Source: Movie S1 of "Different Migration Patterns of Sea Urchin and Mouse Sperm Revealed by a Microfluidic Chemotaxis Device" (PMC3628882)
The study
The authors put sea urchin (Arbacia punctulata) or mouse sperm in the center channel of a three-channel agarose device. Solutions pumped through the two side channels can set up a chemical gradient across the center channel by diffusion. They film the sperm, track the heads, and measure speed, velocity along the gradient axis and persistence length. For sea urchin sperm the test chemical is resact, a peptide from the egg jelly coat.

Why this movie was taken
It is the control for sea urchin sperm, without resact; in control devices artificial sea water was pumped through both side channels. Sperm were loaded at low density (8×10^6 per ml) so that individuals can be followed. Brightfield, no fluorescent marker, room temperature, single panel. The field is 400 µm × 200 µm; the center channel is 400 µm wide. The caption says it plays in real time at 25 fps for 19 s. No clock or scale bar is visible in the frames supplied.

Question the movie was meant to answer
How do sea urchin sperm swim in the channel when no attractant is supplied, and do they show any preferred direction?

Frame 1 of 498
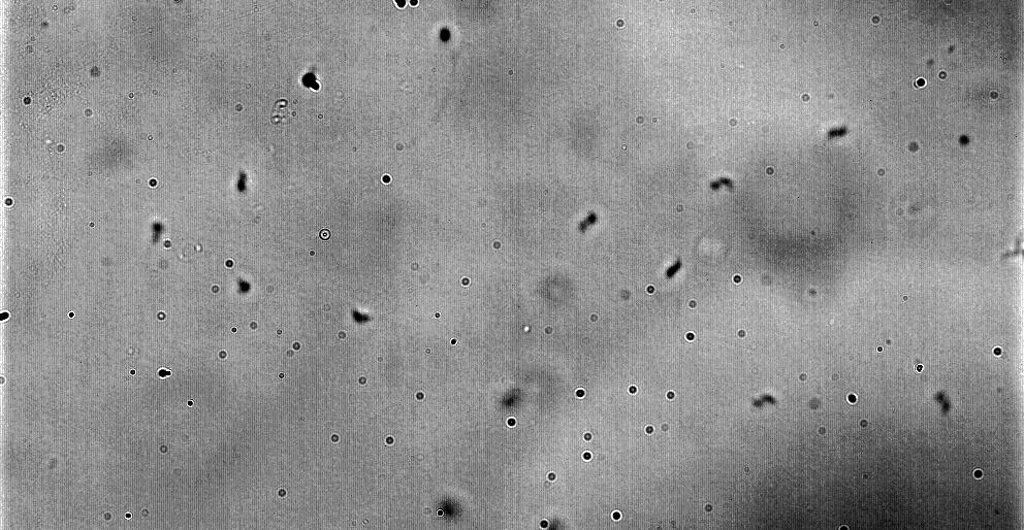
These are Arbacia sperm, cells stripped down to a compact head carrying the DNA, a mitochondrion at its base, and one flagellum. From other work, dynein motors slide the microtubules of the flagellum's axoneme to make it beat, and an asymmetric beat bends the path into circles near a surface or helices in open water. Resact normally binds a guanylyl cyclase receptor on the flagellum; the resulting cGMP rise changes membrane voltage, lets calcium in and adjusts beat asymmetry, so the cell steers toward the egg. Here that input is absent, so the movie tests what the motor does alone and whether the channel itself biases swimming along the axis where a gradient would lie.

About a dozen sperm are scattered across the channel, well separated and without obvious clustering at either side. Many appear as elongated or bent dark bodies roughly 10 µm long, longer than a sea urchin sperm head, so they are probably heads smeared by fast swimming during the exposure; their differing orientations hint at no common heading. The flagella are not resolved. The many small round, ringed bodies could be particles or immotile cells. One frame cannot settle motility or direction; displacement in later frames will.

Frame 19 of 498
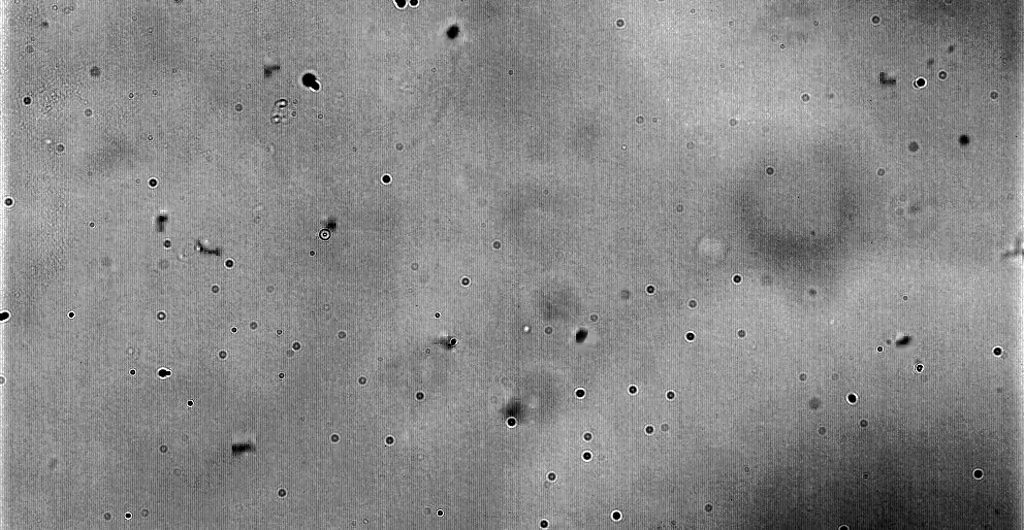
The sperm are swimming by default in circles: over about 0.7 s at least five follow arcs that all bend clockwise as viewed, several turning by about half a circle or more. Loops are roughly 80-100 µm across, and steps near 30 µm per 0.12 s give about 270 µm/s if playback is real time, so heads smearing over 10 µm per frame fits the earlier reading. The shared handedness probably reflects the chiral, asymmetric beat of the flagellum, with cells held near the same surface. One cell swims nearly straight out of view.

Without resact, nothing visibly breaks these loops. Circling cells sweep through many headings, so motion along the channel's gradient axis should largely cancel, though this interval is too short to prove it. One sperm near mid-channel slows sharply after an arc, perhaps meeting the surface. The ringed bodies stay put, so they are probably settled particles or immotile cells.

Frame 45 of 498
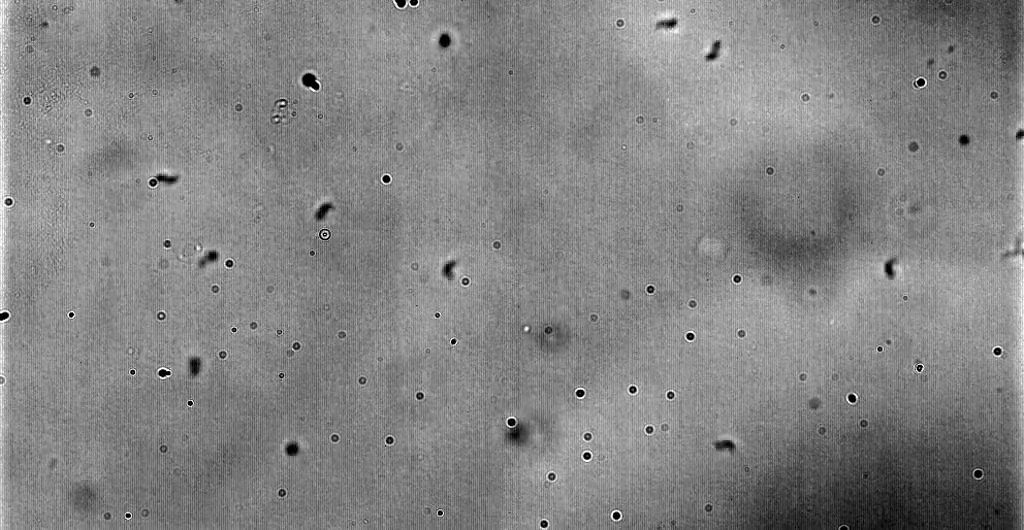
The sperm keep circling, and two can now be followed through nearly complete clockwise loops in about 1 s, one in each half of the channel. The circles are roughly 80-100 µm across, and the cells end only about 6 and 30 µm from where they began, which at real-time playback matches the earlier 270 µm/s. Motion along the gradient axis thus largely cancels within each turn. A path that stays this round suggests a steady flagellar asymmetry, as expected if no resact-driven calcium bursts are resetting the beat, though calcium is not measured here.

Not every path is a tight clockwise loop: a sharp sperm entering at the right edge runs a broad counterclockwise arc, some 190 µm across, so curvature and even its sign can differ between cells.

The stalled mid-channel sperm stays put for about 0.3 s, then swims off at about 250 µm/s along a gentle S for some 160 µm. That rules out a dead motor, but its flagellum cannot be resolved here, so brief sticking and a paused beat look alike. Another cell near the channel edge drifts only about 5 µm and is probably immotile.

Swimmers occupy both halves, with some entering or leaving view, and show no obvious shared drift. One second is still too short to exclude a weak bias.

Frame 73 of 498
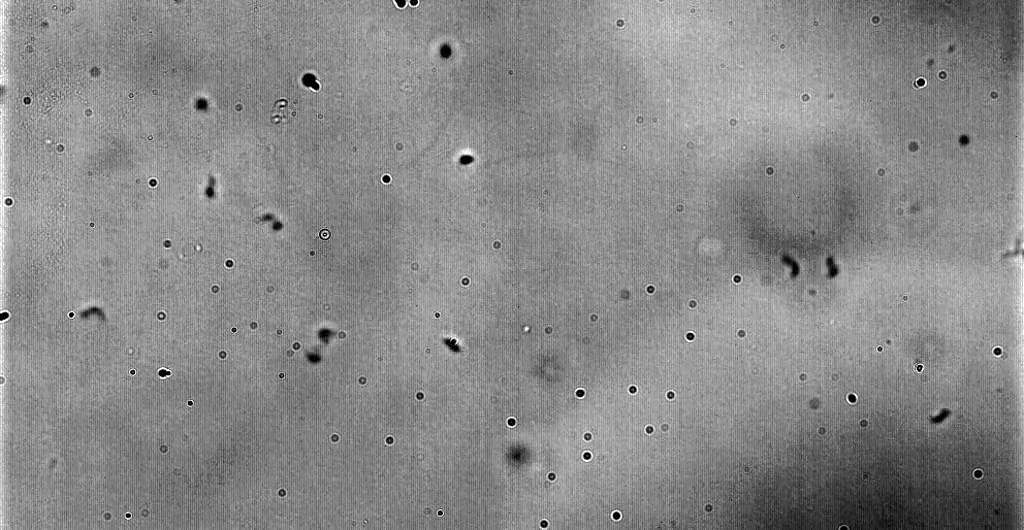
Most sperm are still running on the steady asymmetric beat, but its curvature now looks variable between cells. In about 1.1 s, one sperm in the left half completes roughly one clockwise turn, about 80 µm across, while another in the right half follows a wider arc and ends about 80 µm from its start. A third apparently enters from the right edge and swims nearly straight to mid-channel at about 210 µm/s. With no resact supplied, such runs probably reflect natural variation in beat asymmetry or looser surface contact. A single run along the gradient axis is not a population bias.

One sperm in the middle of the channel slows to about 10 µm per 0.2 s by the end. Faint streaks of flagellum begin to show beside its head; a full-speed beat blurs the flagellum out of view, so its beat is probably slowing.

A compact, non-circling cell carries a still, curved thread about 40 µm long, probably an unbeating flagellum, which marks it as an immotile sperm. It and two blurred bodies creep the same way along the channel, roughly 4-12 µm/s, while settled particles stay put. This suggests weak residual flow, across the gradient axis and far slower than swimming.

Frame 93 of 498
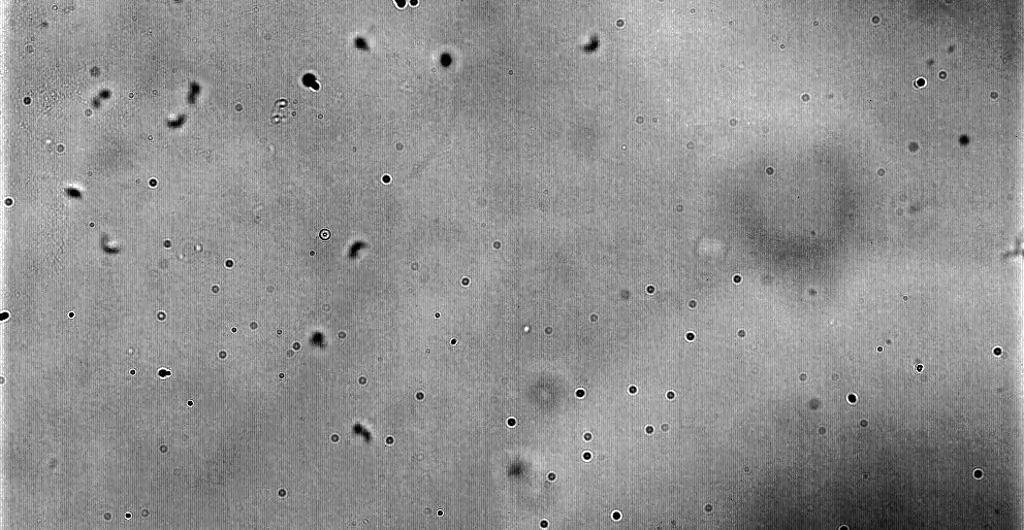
The stalled sperm near mid-channel has stopped its flagellum, then starts it again. For about half a second its head moves only a few µm, and a smooth, curved thread some 35 µm long stands still behind it; then the thread is lost and the cell joins a clockwise arc at roughly 200-250 µm/s. A beating flagellum blurs out of view, so dynein-driven bending probably paused and resumed, which explains the stall better than simple sticking. In other sea urchin sperm, quiescence is linked to calcium entry, and about a tenth of unstimulated cells show a spontaneous calcium rise [PMC7093112]; calcium is not measured here.

Other sperm keep the same handedness but differ in curvature. One in the left half closes a loop about 65 µm across in 0.8 s, ending within about 12 µm of its start despite swimming roughly 190 µm. Another, from the right half, sweeps a much wider half-turn and ends about 130 µm away, at a similar speed. Curvature thus seems to vary more than speed, with no resact required.

Nearly all distinct swimmers now lie in the left half, but a right-half cell also exited at the right edge. With so few cells, this imbalance does not establish attraction. The slow residual drift continues across the gradient axis, so it cannot readily explain the imbalance.

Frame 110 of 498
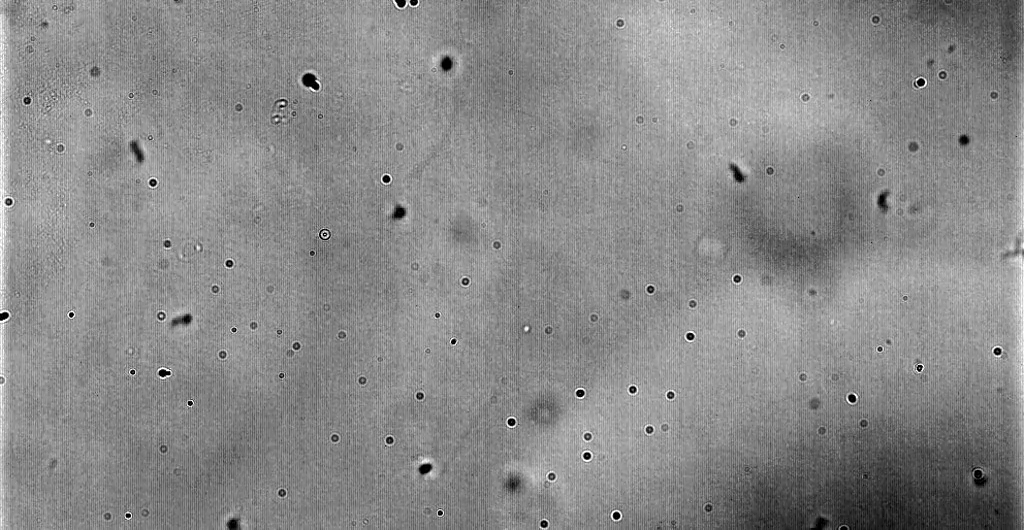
The sperm redistribute through circling alone: with no resact supplied, the earlier left-half excess largely disappears in 0.7 s, leaving about five swimmers in the left half and four in the right. Two sperm enter one after the other near the right side on similar clockwise arcs at about 270 µm/s, while another runs toward the left edge and is lost. That turnover supports chance sampling over attraction.

Two left-half sperm pass within about 10 µm of each other, heading opposite ways, and each appears to continue its own arc, so the close pass had no obvious steering effect.

Another sperm, below mid-channel, finishes a clockwise arc and then nearly stops, covering under 2 µm in the last 0.12 s. Its image becomes compact and its flagellum appears as a still, almost straight thread, so the beat itself has stopped, a second case of arrest without resact.

One defocused cell crosses the lower right at about 190 µm/s, bending counterclockwise and sharpening as it goes. It was probably swimming at another depth, perhaps helically or along the opposite surface, so the shared handedness may apply only to cells near one surface.

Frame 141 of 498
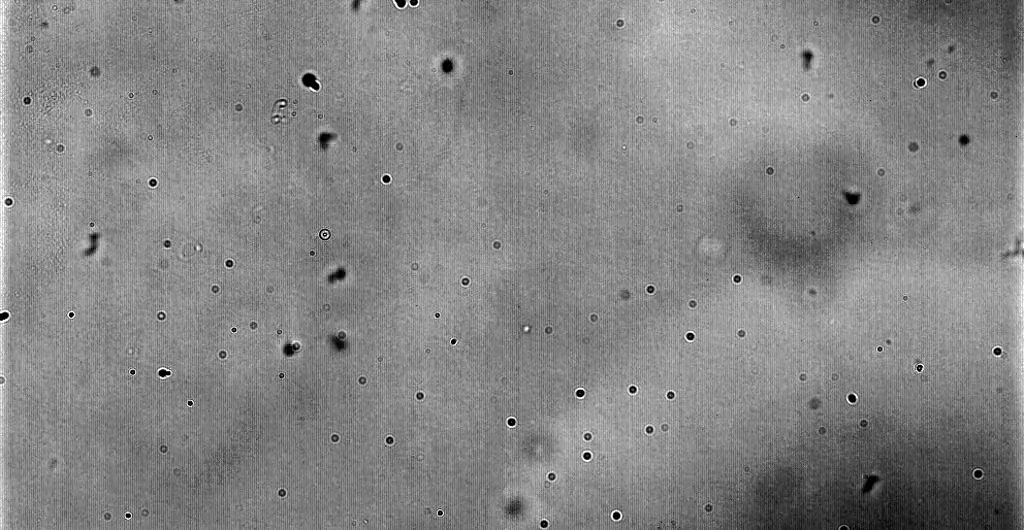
The sperm keep looping without resact, and one shows how the loop limits its travel. Starting in the right half, it completes roughly five-sixths of a clockwise turn about 120 µm across, covering some 320 µm in 1.24 s (about 260 µm/s) yet ending only 60 µm or so from its start. A steady asymmetric beat thus turns fast swimming into little net progress along the gradient axis.

The sperm arrested below mid-channel keeps its flagellum still for about half a second in all, then swims off just after another passes close enough for their images to nearly touch. Contact or flow from the neighbour may have triggered the restart, but the timing could be coincidence.

The left half again holds more swimmers, about six to three. Because circling keeps cells local, counts this close in time are not independent, so uneven sampling remains likelier than attraction. Two blurred bodies still drift 7-12 µm/s across the gradient axis.

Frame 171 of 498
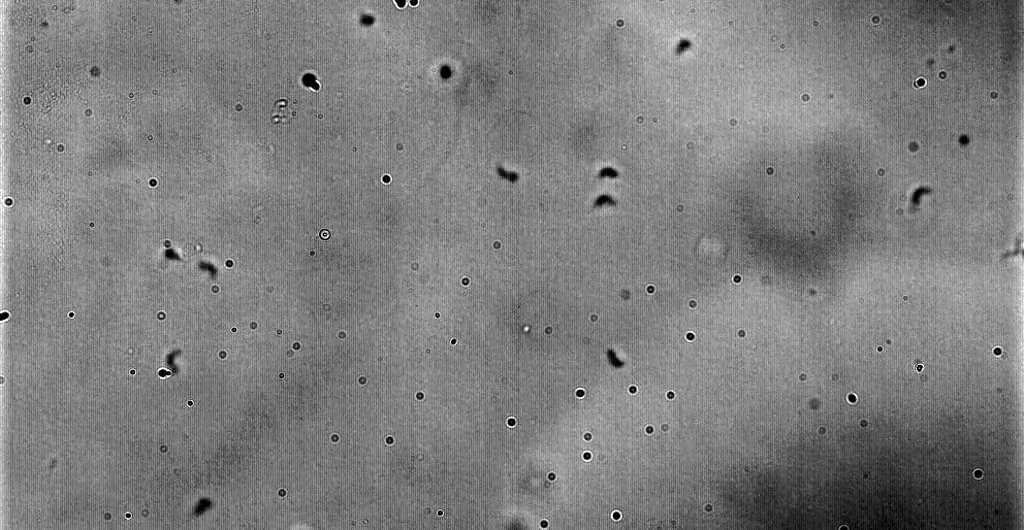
The sperm keep turning steady flagellar asymmetry into loops, and one in the right half gives a nearly complete example. It closes most of a clockwise circle about 115 µm across in 1.2 s, swimming roughly 310 µm (260 µm/s) but ending only about 50 µm from its start. This speed and curvature closely match the loop in the previous interval. If it is the same cell, its beat asymmetry has stayed stable over about two turns without resact.

Another right-half sperm arrests for about 0.4 s, with a still piece of flagellum visible beside its compact head. It restarts just as a blurred swimmer comes into focus nearby, and the two swim side by side for roughly 0.3 s, ending about 11 µm apart. Shared handedness and chance could align them; fluid coupling between their flagella is possible but undemonstrated.

The left-half excess has faded to about five per half, with one near the midline. That again favours mixing and turnover over attraction.

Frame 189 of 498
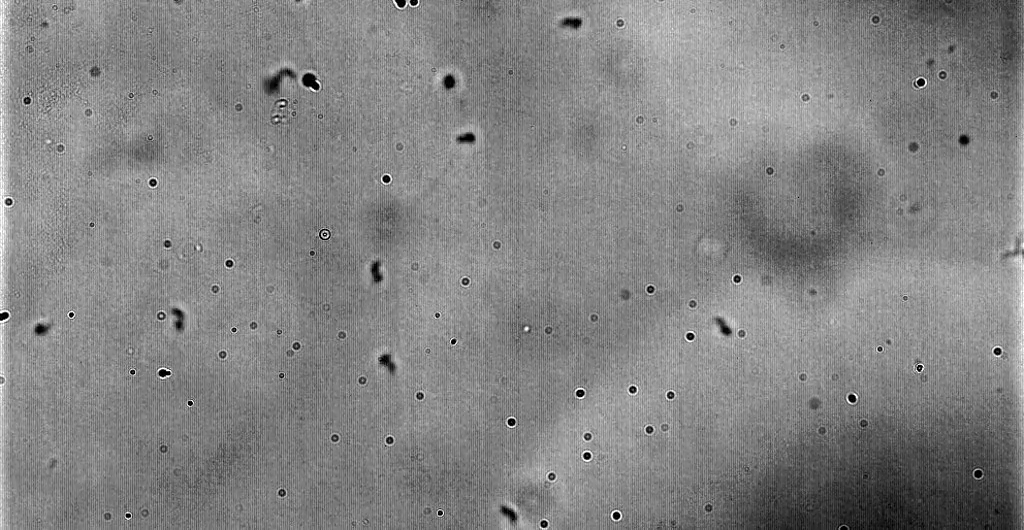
The sperm keep turning a steady asymmetric beat into closed loops, and one near mid-channel completes about five-sixths of a clockwise turn in 0.72 s. It swims roughly 175 µm (about 245 µm/s) around a 65 µm loop, ending only about 20 µm from its start. A right-half cell swims slightly faster, about 260 µm/s, but completes only half a turn and travels some 110 µm. Curvature again differs far more than speed, so each cell's beat asymmetry or surface contact probably sets how far it gets.

The side-by-side pair keeps its spacing for about 0.12 s, then widens to roughly 24 µm. That argues against lasting flagellar coupling and favours a chance meeting.

A defocused body sweeps about 75 µm through the left half at roughly 215 µm/s, so it is a swimmer at another depth, not drifting debris. The left half again holds most of the sharp swimmers, but these repeated swings still look like sampling, not attraction.

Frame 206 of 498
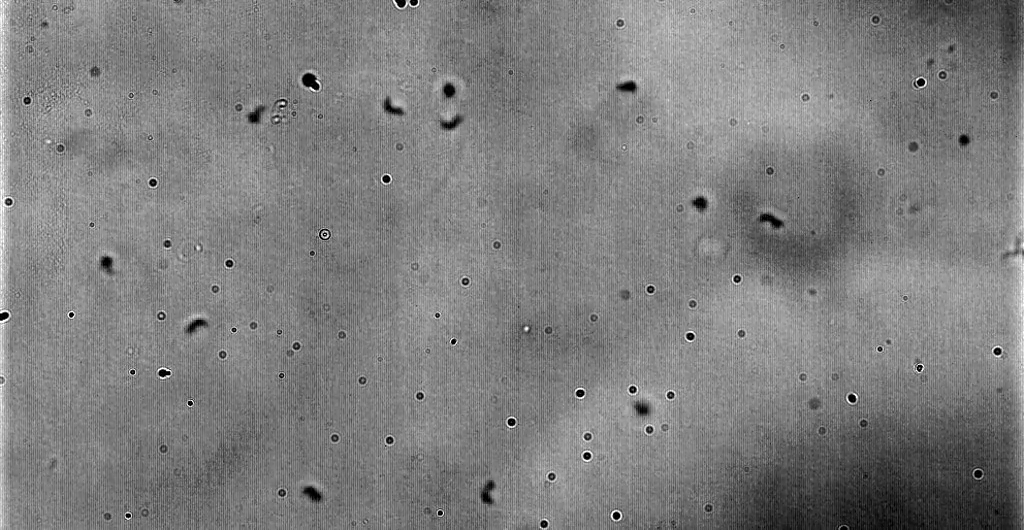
The sperm now give the clearest sign that a steady, asymmetric beat returns a cell almost to where it began. In 0.68 s, two left-half sperm each complete roughly one clockwise turn, about 50-60 µm across, swimming some 160-170 µm (about 240-250 µm/s) but ending only 7-10 µm from their starts. One may be the mid-channel looper of the last interval; if so, its beat asymmetry has stayed stable over about two turns without resact.

One looper passes within about 11 µm of another sperm, and both appear to keep curving clockwise, again arguing against strong mutual steering.

One right-half sperm stays in place for about 0.5 s, with a faint still thread beside its head, so its flagellum has probably stopped. A second sperm moves round it at about 5-14 µm for some 0.3 s, more slowly than most, and leaves first. The arrested cell then swims off too.

A blurred swimmer sharpens while bending clockwise, so cells arriving from another depth need not turn the opposite way.

Arrivals from the edge and from depth raise the right-half count from about two to four, against seven on the left, consistent with local circling and turnover.

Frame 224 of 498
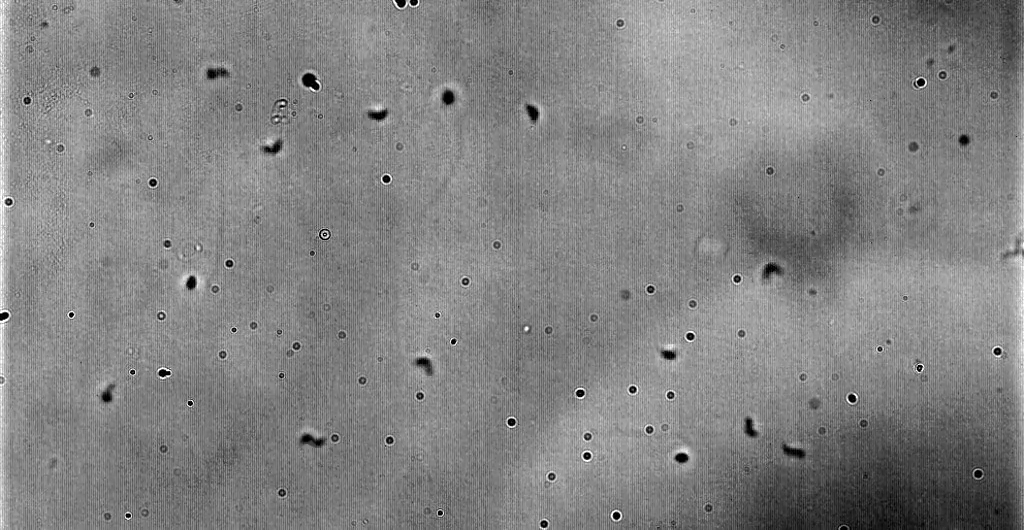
The sperm still circle without resact, and one switches between stop and go within half a second. A blurred right-half body first shifts only about 7 µm in 0.12 s and sharpens as it reaches this plane, pauses briefly, moves off at up to about 170 µm/s, then stops again. This second stop lasts for the rest of the interval, and its flagellum now stands out as a still thread over 40 µm long, so the beat has arrested.

Two upper left-half sperm swim clockwise loops about 70 µm across, nearly in step, at some 240 µm/s. Their spacing widens from about 22 to 43 µm, which favours similar beat asymmetry over mutual locking. A third left-half sperm closes a loop, then moves only about 5 µm in the last 0.12 s as its flagellum also becomes visible. Arrest thus occurs in both halves without resact.

Another runs almost straight to the left edge, covering about 115 µm at 250 µm/s. With about seven swimmers on the left and six on the right, such runs show no population bias.

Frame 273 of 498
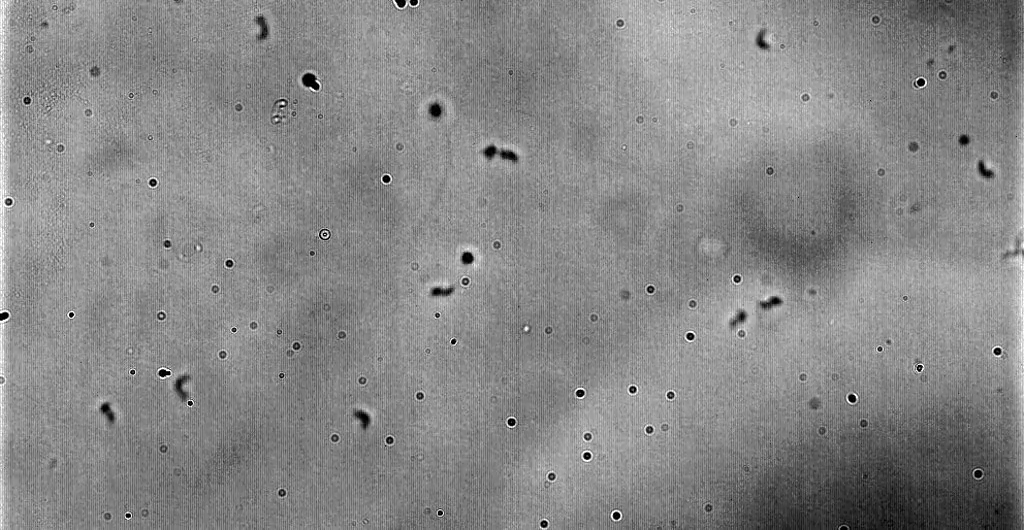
The sperm keep circulating without resact, and one encounter shows the force a beating flagellum can apply to its surroundings. The compact, non-circling cell in the upper left half creeps at about 3 µm/s until a swimmer comes within roughly 7-10 µm. It is then displaced about 5 µm against its drift, swings back while ending some 5 µm to one side, and resumes the slow creep. The swimmer probably pushed it by contact or by the flow it generates, which supports a passively carried, immotile cell.

The two arrested sperm, one in each half, restart. The right-half cell moves off within about 0.1 s; the left-half cell holds a straight, still flagellum for about 0.4 s, then leaves. Both were therefore temporarily quiescent, not exhausted.

A right-half excess of roughly seven to five becomes a left-half excess of about eight to four in the last 0.3 s. Two cells near the midline probably crossed it during that time. A split that reverses this fast reflects where cells are on their loops, not attraction.

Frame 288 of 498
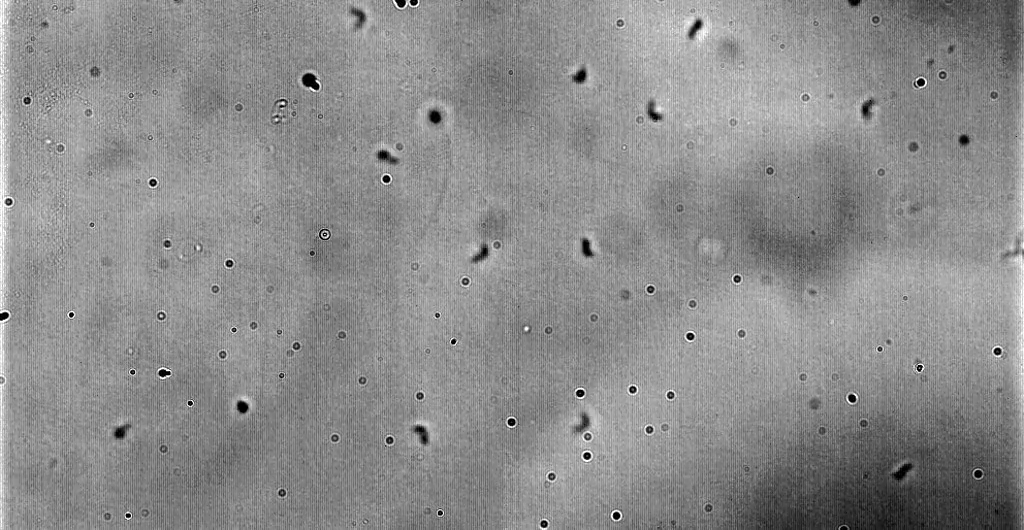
The sperm keep circling without resact, and a crowded encounter now tests whether neighbours redirect them. Three swimmers converge near mid-channel to within about 11-17 µm of one another, then separate within 0.2 s, apparently along clockwise paths. Their identities are uncertain at the closest point, but they form no lasting cluster, so any fluid coupling between flagella was probably too brief to align them.

In the lower left half, one sperm closes a loop about 50 µm across in 0.52 s, swimming roughly 140 µm (270 µm/s) yet ending about 7 µm from where that turn began. Another, at about 260 µm/s, follows a wider arc across the midline and ends some 110 µm away.

A compact, slow mid-channel sperm accelerates into a clockwise arc. Another, in the lower left, makes little headway for about 0.2 s, but its head keeps jittering by several µm and no still flagellum appears. This one was probably still beating, held up at the surface or pointing out of the plane, so not every pause is a flagellar arrest.

The left-half excess becomes roughly six left and seven right, as crossings and arrivals mix the cells without evident attraction.

